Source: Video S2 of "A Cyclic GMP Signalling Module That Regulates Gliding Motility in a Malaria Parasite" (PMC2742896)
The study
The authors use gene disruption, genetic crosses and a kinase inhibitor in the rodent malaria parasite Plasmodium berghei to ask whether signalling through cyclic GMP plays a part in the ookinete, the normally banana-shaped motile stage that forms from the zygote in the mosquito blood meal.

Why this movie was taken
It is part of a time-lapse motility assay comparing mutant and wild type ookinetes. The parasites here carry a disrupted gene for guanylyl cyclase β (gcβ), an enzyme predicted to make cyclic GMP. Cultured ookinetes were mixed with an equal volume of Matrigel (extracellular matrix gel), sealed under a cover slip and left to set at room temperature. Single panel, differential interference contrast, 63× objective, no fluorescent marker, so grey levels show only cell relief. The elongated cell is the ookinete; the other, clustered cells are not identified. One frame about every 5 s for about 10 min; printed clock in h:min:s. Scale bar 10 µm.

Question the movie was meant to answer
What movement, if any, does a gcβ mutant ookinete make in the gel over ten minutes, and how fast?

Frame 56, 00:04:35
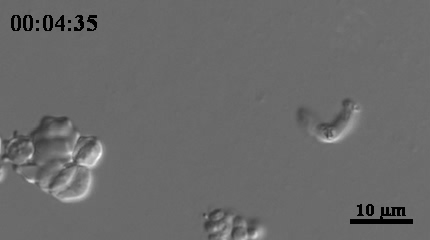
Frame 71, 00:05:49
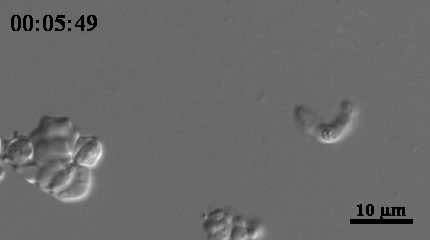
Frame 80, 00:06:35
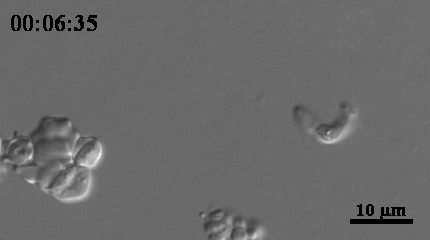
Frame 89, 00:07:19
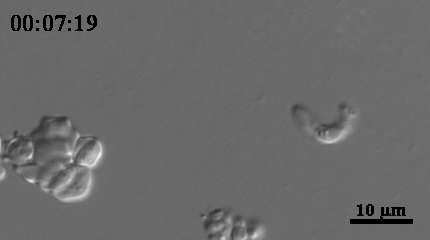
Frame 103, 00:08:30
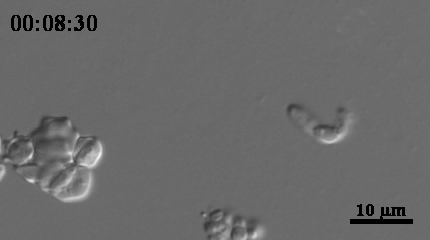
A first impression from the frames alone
The arms exchange focus at fixed places in the gel, which threading alone does not predict: a hidden tilt or slow screw motion. Seen: space already occupied by the far arm goes from blurred to sharply outlined, while the space of the opposite arm goes from sharp to blurred, and the cell clusters keep nearly the same focus. If the body only followed a fixed path, each place along the path should keep its depth and focus while different body parts passed through. Inference: the cell also see-saws or rolls about the bend while sliding. Established: wild type ookinetes glide along a helix, so this could be a very slow remnant of the corkscrew, so far judged absent. Passive tilt in a settling gel is the main rival. Either way, movement in depth is missing from the 0.3 to 0.4 µm per minute estimate.

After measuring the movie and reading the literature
One slow mutant ookinete tilts while gliding
In the one filmed malaria ookinete lacking a cyclic-GMP-making enzyme, the front end comes into focus and the rear end goes out of focus as the cell creeps about 3 µm through gel, which may be a slowed version of the normal corkscrew glide.

A Plasmodium ookinete normally corkscrews through gel, so its crescent keeps swinging its ends up and down as it advances. Does a gcβ mutant, creeping at a small fraction of normal speed, still do this? The deciding tests, a z-stack, a motor inhibitor and more cells, cannot be run here. There is one cell and less than one cycle.

The cell does glide. Front tip, internal granules and rear tip shift together by about 3 µm, while the bend stays at one place in the gel. The leading end is the one the authors mark as apical.

During this slide the two ends exchange focus. The front-tip edge tightens threefold and the rear-tip edge spreads, although falling contrast inflates the rear figure. The first three frames include a real focus change, which serves as a ruler: the neighbouring clusters stay near one position on it afterwards, and the step moves the two arms in opposite directions. So the arms lie on opposite sides of the focal plane.

The sharper claim, that fixed places change focus, holds for one of two arms. At the rear, a part that had been sharp blurs on reaching a place that had also been sharp. At the front the dark defocused lobe fades, but normalised texture is flat or only modestly raised, and a sloping path would suffice. Other results also go against a clean see-saw: the front sharpens mostly by frame 65 and the rear blurs later, rear shading does not change sign, and a gradient/contrast measure for the rear rose slightly.

The simplest account is ordinary helical gliding, slowed. One wild type cell shows a like exchange between frames 16 and 31, about 75 seconds, and one pdeδ cell does too, both judged by eye. With the published helix, 3 µm of travel would turn the cell by about a sixth of a revolution if its geometry were normal. Bending in depth, or a sloping track with a thin tail, remain possible. Passive settling is unlikely because the clusters are still.

The paper reports slow gcβ gliding, and measures rotation for wild type and pdeδ but not gcβ; its summary drawing shows gliding blocked. The nearest known result is that a few ookinetes slowed by cytochalasin keep short left-handed helices. What is left as new is small: opposite depth changes in the two arms of one gcβ cell, mostly expected, with rotation and its cause inferred.

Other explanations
(1) Threading along a fixed sloping path, about 0.15: explains the front tip coming into focus and most of the front arm; fails for the rear arm unless a thinner rear end, or granules rolling to the far side, causes the loss of texture.
(2) Bending of the body in depth while sliding, about 0.15: fits the front and rear not changing in step; the authors mention bending even in ctrp mutants; constant projected length argues mildly against. Single-plane DIC cannot separate it from tilt.
(3) Passive tilt from gel settling, about 0.07: clusters neither drift nor change focus much, and the authors state that Matrigel prevents passive cell movement; there are no beads close to the cell, so a local effect is not excluded.
(4) Stage focus drift or compression, about 0.03: cluster focus nearly constant; the rear loss far exceeds the small cluster loss.

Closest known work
Nearest: PMC4286792 (passages opened): 3D tracking of P. berghei ookinetes in Matrigel; left-handed helix, pitch 12.6 µm. With 100 nM cytochalasin D, 6 of 56 tracks stay chiral, all left-handed, similar radius, longer period, shorter pitch. Same: weakened motility can keep a helix. Differs: drug, centroid tracks, no gcβ, no arm tilt. Left as new: only the opposite depth change of the two arms in one gcβ cell.
PMC9839348 (passages opened): Toxoplasma passes through a constriction fixed in the matrix while moving helically. Differs: organism, seconds not minutes; no such constriction is shown here.
PMC3942320 (passages opened): gcβ speed in Matrigel at one frame per 20 s; calls gcβ nonmotile; no rotation in passages read.
PMC8033522 (passages opened): gels alter ookinete paths; sporozoites leave focus; no gcβ in passages read.
PMC3402405 (opened, search words gave no match). PMC6760768 (abstract only): mutant with stretching but no productive motility.

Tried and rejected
Global focus drift (cluster projection on the frame 1-3 step). Gradient/contrast was noisy and depended on edge orientation: for the rear arm box it rose slightly late (0.159 to 0.185), against the reading, so it was set aside for tip-edge spread and matched-part texture; this choice is after the fact. A separable place-by-part model was dropped because it would absorb a uniform drift. Handedness from DIC shading: z direction not recorded and the rear showed no sign change. Wild type turn rate was judged by eye; the automatic mask merged with other cells.

